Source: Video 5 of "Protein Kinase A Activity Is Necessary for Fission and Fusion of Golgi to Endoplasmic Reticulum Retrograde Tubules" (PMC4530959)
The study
The authors ask whether protein kinase A (PKA) activity regulates the retrograde transport of Golgi proteins to the endoplasmic reticulum (ER) in cultured mammalian cells. They use brefeldin A (BFA), a fungal metabolite already known to cause Golgi proteins to redistribute towards the ER, alone or together with PKA inhibitors.

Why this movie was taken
It is one of the live recordings of a Golgi matrix protein in NRK (rat kidney fibroblast) cells given BFA (5 µg/ml) together with the kinase inhibitor H-89 (30 µM), to compare with cells given BFA and a different PKA inhibitor, the peptide myr-PKI-A. The cells express GFP-GRASP55, which labels the medial-Golgi matrix (probably by transient transfection; the movie caption does not say). Single panel, greyscale fluorescence, bright = GFP-GRASP55, at 37°C. The printed clock is minutes:seconds, in the paper's live figures the time after treatment began; it runs from 13:20 to 23:10, about 10 s per frame over 60 frames. Scale bar 5 µm.

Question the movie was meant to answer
How do the distribution and shape of the GFP-GRASP55-labelled structures behave over time during treatment with BFA and H-89?

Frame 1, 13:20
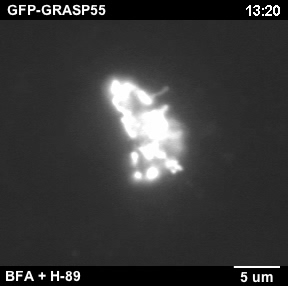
The Golgi of this NRK cell is still a compact organelle more than 13 minutes into treatment. It is normally a ribbon of stacked cisternae, kept in place by microtubules and supplied by the ER, with COPI vesicles carrying material back. GRASP55 is a lipid-anchored matrix protein on the cytosolic face of medial cisternae, where it helps hold stacks and ribbon together. From other work, BFA traps Arf1 with its exchange factors, so Arf1 is not activated and COPI comes off the membrane; Golgi membranes then extend tubules along microtubules and fuse with the ER. The cis-Golgi matrix proteins GRASP65 and GM130 stay behind in remnants (PMC4701983), but GFP-GRASP55 is not so stable: in the companion cell given BFA alone, long tubules radiate by 4:30 and most of the Golgi signal has dispersed by 9:25. The experiment asks whether this retrograde route needs PKA, though H-89 also inhibits other kinases.

Here GFP-GRASP55 remains concentrated in a cluster about 12 µm long, with little signal elsewhere in the cell, so no large redistribution to the ER is evident. The cluster is lobed, with rounded bodies apparently separate at one end, possibly early fragmentation or simply this cell's starting shape. One thin process, about 2 µm long, and a shorter stub project from it, probably membrane tubules, so tubulation may not be fully blocked. Saturation hides the internal structure.

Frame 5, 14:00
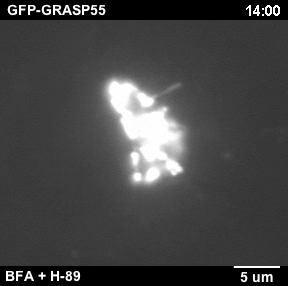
The Golgi is still able to send out membrane with both drugs present. The thin process noted earlier lengthens from about 2 to 3.3 µm, mostly in the last 20 s, and its kinked shaft straightens, as expected of a tubule under tension. Its base stays on the same lobe, so it is growing rather than drifting. Its tip averages about 0.05 µm/s in that faster phase, well below typical kinesin speeds in other systems. A motor pulling along a microtubule against membrane tension, or the growing microtubule tip itself, could draw it out; the movie shows neither. The tubule is much dimmer than the cluster, so it carries little GRASP55, and it remains attached with no sign of fusing with the ER.

The neighbouring stub does not extend, and the main mass and the rounded bodies at its end keep their places. Tubulation is therefore local, not a wholesale collapse. The field and cluster brighten together, probably from display scaling, so this is not evidence of GRASP55 release.

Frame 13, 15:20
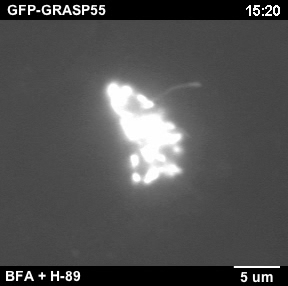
The Golgi tubule keeps growing at its far end: it goes from about 3.3 to 5.3 µm, its tip advancing at roughly 0.03 µm/s, slower than the earlier burst. The newly added part bends away from the original line, as if following a curved track, probably a microtubule, though none is labelled. As it lengthens, the shaft becomes thinner and dimmer and a brighter, thicker segment persists at the tip. Membrane is probably being stretched faster than the Golgi supplies it, leaving more membrane, or more GRASP55, at the leading end. The tubule stays attached, with no abrupt loss of signal that would suggest fusion with the ER.

The main Golgi mass stays in place. Its hazy flank resolves into separate lobes, and two bodies at the far end look more joined, but the stub blurs at the same time, so refocusing may explain these changes better than remodelling. Background keeps rising evenly; with the cluster saturated, display scaling remains likely but slow GRASP55 release cannot be excluded.

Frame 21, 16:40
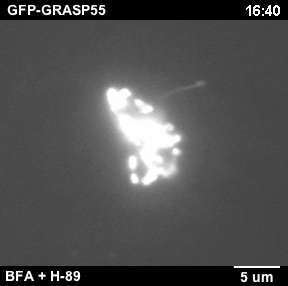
The Golgi tubule has stopped making steady progress and now behaves like membrane pulled both ways. Its tip slips back by nearly 1 µm in the first 10 s, then creeps out again at about 0.02 µm/s, for a net gain of only about 0.5 µm. The bent shaft straightens as it re-extends, so pulling has probably resumed against membrane tension. The bright tip persists, while the base is too dim to confirm continuity with the Golgi.

A second, very faint tubule grows to nearly 2 µm from a lobe on the same flank, then loses about 1 µm between 16:10 and 16:20 and leaves only a short stub. The long tubule stays sharp through this loss, so defocus is an unlikely cause. A sudden recoil like that of the first tubule would fit best; its outer part could also have detached or fused, but no burst of signal shows either.

The lobes near the long tubule's base gradually move about 0.5 µm toward the main mass. One becomes beaded and another lobe at the opposite end dims, through modest remodelling or a small change of focus. Background no longer clearly rises, so most GRASP55 still appears to be retained at the Golgi.

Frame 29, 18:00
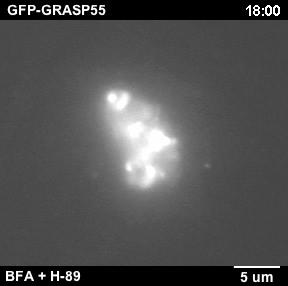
The Golgi still holds most of its GRASP55, and its apparent breakdown at the end is better explained by a change of focal plane than by collapse into the ER. The tubule first gives ground: its tip swings sideways and back by about 1 µm by 17:10. It then creeps outward again by about 0.5 µm before it fades, at roughly the slow pace of its earlier recovery. The outward pull has therefore probably slipped and re-engaged, rather than being beaten by membrane tension. The lobes largely keep their arrangement until 17:30.

From 17:50 the tubule fades and the Golgi mass softens together, while faint puncta sharpen about 3 µm outside it. This combination points to refocusing, so tubule fusion or detachment cannot be inferred; a very faint spot stays where the tip was. The puncta may be peripheral GRASP55 remnants lying at another depth, not newly formed ones. Some bright bodies remain recognisable, and the cytoplasm shows no matching rise in signal, which argues against wholesale release.

The lobe that dimmed by 16:40 brightens and dims again here, which also fits focus rather than remodelling.

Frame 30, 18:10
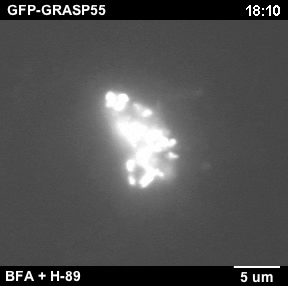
The Golgi has kept its GRASP55-bearing membrane together: within 10 s its lobes regain sharp edges in nearly the same places, too quickly and too coordinately for disassembly and rebuilding. This supports the refocusing explanation for the softening at 18:00. The cluster spans about 11 µm, against about 12 at the start, so it has compacted slightly rather than spread. The cytoplasm gains no obvious signal, so nearly five minutes of recording have brought no wholesale move of this matrix protein into the ER.

Small bodies now stand out along the flank and around the gap at one end. They were probably blurred rather than newly cut off, and thin bridges between them could be hidden. The outlying punctum fades as the Golgi sharpens, fitting a peripheral remnant at another depth.

The long tubule does not clearly return. A very faint spot about 5 µm beyond the flank might be its tip, but no continuous shaft clearly links it to the Golgi, so retraction, detachment and defocus all remain possible.

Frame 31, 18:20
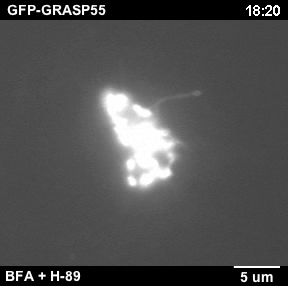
The Golgi tubule never collapsed: it is still drawn out under BFA and H-89, about 5 to 5.5 µm long, running from beside the elongated flank lobe to a bulbous tip. The tip lies where the very faint spot was at 18:10, so that spot was the tip and the tubule had mainly gone out of focus; regrowing this far in 10 s would need about 0.5 µm/s, some ten times its earlier pace. GRASP55-bearing membrane therefore persists in a long extension without evident fusion with the ER, probably held out along a microtubule against membrane tension. Its base fades into the Golgi's glare, so attachment is likely but not proven.

The Golgi also looks more continuous, with the rounded end bodies joined to the main mass and flank bodies forming a loop around a gap. These bridges probably lay at another depth, though saturation may exaggerate them. A short, faint spike about 1 µm long stands at the flank where the second tubule shortened around 16:20, so the same site is probably tubulating again, or its stub has come back into focus. The cytoplasm gains no clear GRASP55 signal.

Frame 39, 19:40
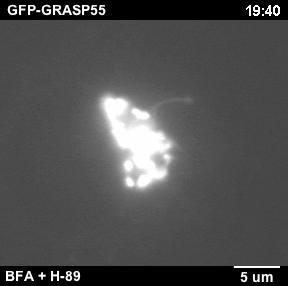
The Golgi tubule loses ground quickly, then stalls, as if its tip briefly lost its grip before holding again. By 18:30 the tip has fallen back about 1.1 µm, much like the slip at 15:30. It then barely moves for over a minute, leaving the tubule about 4.5 µm long. Its outer shaft changes from nearly straight to a gentle arc, suggesting lower tension after the slip; membrane tension probably drove the recoil, and a microtubule attachment or motor may be holding what remains. The tip dims late without an abrupt loss, so bleaching or defocus is likelier than fusion with the ER.

The Golgi itself stays intact, though its elongated end settles by about 0.4 µm toward the main mass, a slight compaction. The short flank spike dims at first but persists at about 1 to 1.4 µm, so this second extension is also being held. The loop around the gap becomes beaded, which a small focus change could explain. The cytoplasm gains no clear signal, so GRASP55 remains mostly on Golgi membranes more than 19 minutes into treatment.

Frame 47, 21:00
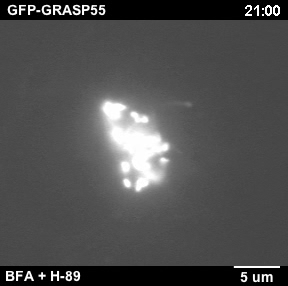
The Golgi stays clustered and keeps its GRASP55; its more broken-up look is probably another shift of focal depth rather than real fragmentation. The bridge between the lobe at one end and the main mass dims, the elongated flank lobe shows two beads and small bodies stand out by the gap. Much the same pattern appeared when focus moved between 17:40 and 18:10. Part of it arises between 19:50 and 20:10, as some edges sharpen while another body blurs. Bleaching may add to the gradual dimming, and some thinning of linking membrane cannot be excluded.

The tubule's tip shifts only about 0.5 µm, in the same direction as nearby lobes, so it remains held, probably on a microtubule. Its tip stays bright while the proximal shaft fades, leaving the outer 2.5 to 3 µm clear and only a faint trace toward the flank. Without obvious recoil or flow into the ER, thinning or defocus seems likelier than fission, but attachment is not proven.

The second, fainter tubule at the flank now reaches about 1.5 µm, so two GRASP55-bearing extensions persist side by side without visible entry into the ER. The cytoplasm gains no clear GRASP55 signal.

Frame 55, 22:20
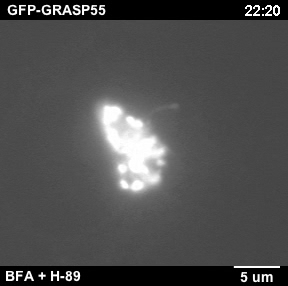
The Golgi tubule is slowly being drawn back while apparently still joined to the Golgi. Its tip holds until about 21:30, retreats at roughly 0.03 µm/s until 22:10, then pauses. The net retreat is about 1.5 µm, or some 1.2 µm after allowing for the whole Golgi's small shift. This is slower than the earlier abrupt slips, so the outward pull is probably yielding gradually to membrane tension rather than letting go. The shaft reappears as an arc reaching the flank beside the elongated lobe, about 3.3 µm long, which argues against the detachment left open at 21:00.

By 22:10 a continuous band again joins the end lobe to the main mass, as expected if the gaps seen at 21:00 came from focal depth. One lobe by the gap sharpens while its neighbour blurs, which also fits refocusing better than membrane fusing again. The cytoplasm gains no clear signal, so GRASP55 remains mostly on clustered Golgi membranes.

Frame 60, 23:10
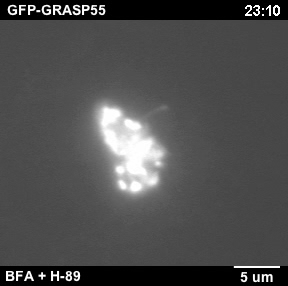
The Golgi tubule resumes its slow withdrawal while the Golgi still holds its GRASP55. The tip stays put until 22:30, then retreats at about 0.03 µm/s, the same pace as before. It loses roughly 1.1 µm, or 0.9 µm after allowing for the cluster's own shift. The visible shaft shortens to about 2.6 µm and still reaches toward the flank. Membrane tension is probably reclaiming the tubule as the outward pull weakens, so its contents return to the Golgi rather than to the ER.

The flank lobes blur at 22:30 and are distinct again by 22:40, which fits focus rather than remodelling. The two beads of the elongated lobe look more like one body, a difference too small to call fusion.

Over ten minutes the Golgi has extended and partly retracted a tubule and compacted from about 12 to 10 µm, with no wholesale dispersal. In the companion cell given BFA alone, the same reporter tubulates widely and has mostly left the Golgi by 9:25. Retention past 23 minutes therefore fits a block or delay when H-89 is added, although one cell per condition and H-89's other targets do not prove that PKA is the cause.

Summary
The Golgi depends on Arf1-driven COPI coats and microtubules. From other work, BFA removes the coat, so Golgi membranes form tubules and fuse with the ER. In the companion cell given BFA alone, GFP-GRASP55 enters many long tubules by 4:30 and has mostly dispersed by 9:25. Here one NRK cell, with BFA and H-89 present, keeps most GFP-GRASP55 in a lobed cluster from 13:20 to 23:10. One tubule grows from about 2 to 5.3 µm by 15:20, slips at 15:30, re-extends by 16:40, slips again by 17:10 and creeps out once more. It is still long at 18:20 after fading from focus around 18:00–18:10. It slips by 18:30, holds, then withdraws slowly from about 21:30, reaching about 2.6 µm at 23:10. A second, fainter tubule reaches nearly 2 µm by 16:10, shortens abruptly, and a similar one stands at the same site from 18:20. Outward pull, probably along a microtubule, seems to yield to membrane tension. The cluster shortens from about 12 to 10 µm and shifts by 2–3 µm, while its lobes remain recognisable. No fusion with the ER is seen.

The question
Partly answered. GRASP55 distribution is clear for this cell and window: it stays in a compact cluster at 13:20, 16:40, 18:10, 21:00 and 23:10, without wholesale dispersal. Background rises early by the same amount across the whole field, which fits a display offset better than ER labelling, then levels off; with the cluster saturated, slow partial release cannot be excluded. Shape is less certain: a main tubule extends and partly retracts, a fainter one comes and goes, the cluster compacts, and most apparent breaking and rejoining of lobes fits focus changes. The first 13 minutes are missing. The contrast with BFA alone, where the reporter disperses by 9:25, supports a block or delay with H-89. Companion cells given BFA with myr-PKI-A also keep a compact cluster with long-lived tubules past 20 minutes, which favours PKA over another H-89 target. These are single cells, so neither the size of the effect nor PKA as its cause is established here.

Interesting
1. The tubule alternates slips of about 1 µm within 10–20 s with holds and slow movement at 0.02–0.05 µm/s. This could mean intermittent motor attachment, or growth tied to a microtubule tip, as known for ER tubules (PMC7090928). The motion is fairly certain, the cause a guess. Test: image labelled microtubules and kinesin, then add nocodazole or inhibit kinesin.

2. The tubule carries a brighter tip in nearly every sharp frame (15:20, 16:40, 21:00). A companion BFA and H-89 cell holds a tubule with a bright bulb at its tip from 19:50 to 48:30, so the bulb is probably not a focus effect. GRASP55 or extra membrane may collect there, perhaps at an anchorage site or where fusion with the ER stalls. Fairly sure of the bulb, unsure of enrichment. Test: compare with a membrane dye and an ER marker, using unsaturated volumetric imaging.

3. Rounded bodies at one end keep nearly the same arrangement from 13:20 to 23:10 while the cluster shifts and shortens. They could be remnants tethered by matrix or hidden membrane. Persistence is likely, the linkage a guess. Test: photobleach one body to check exchange, use electron microscopy for bridges, deplete GRASP55 or GM130, and track a fiducial to exclude stage drift.

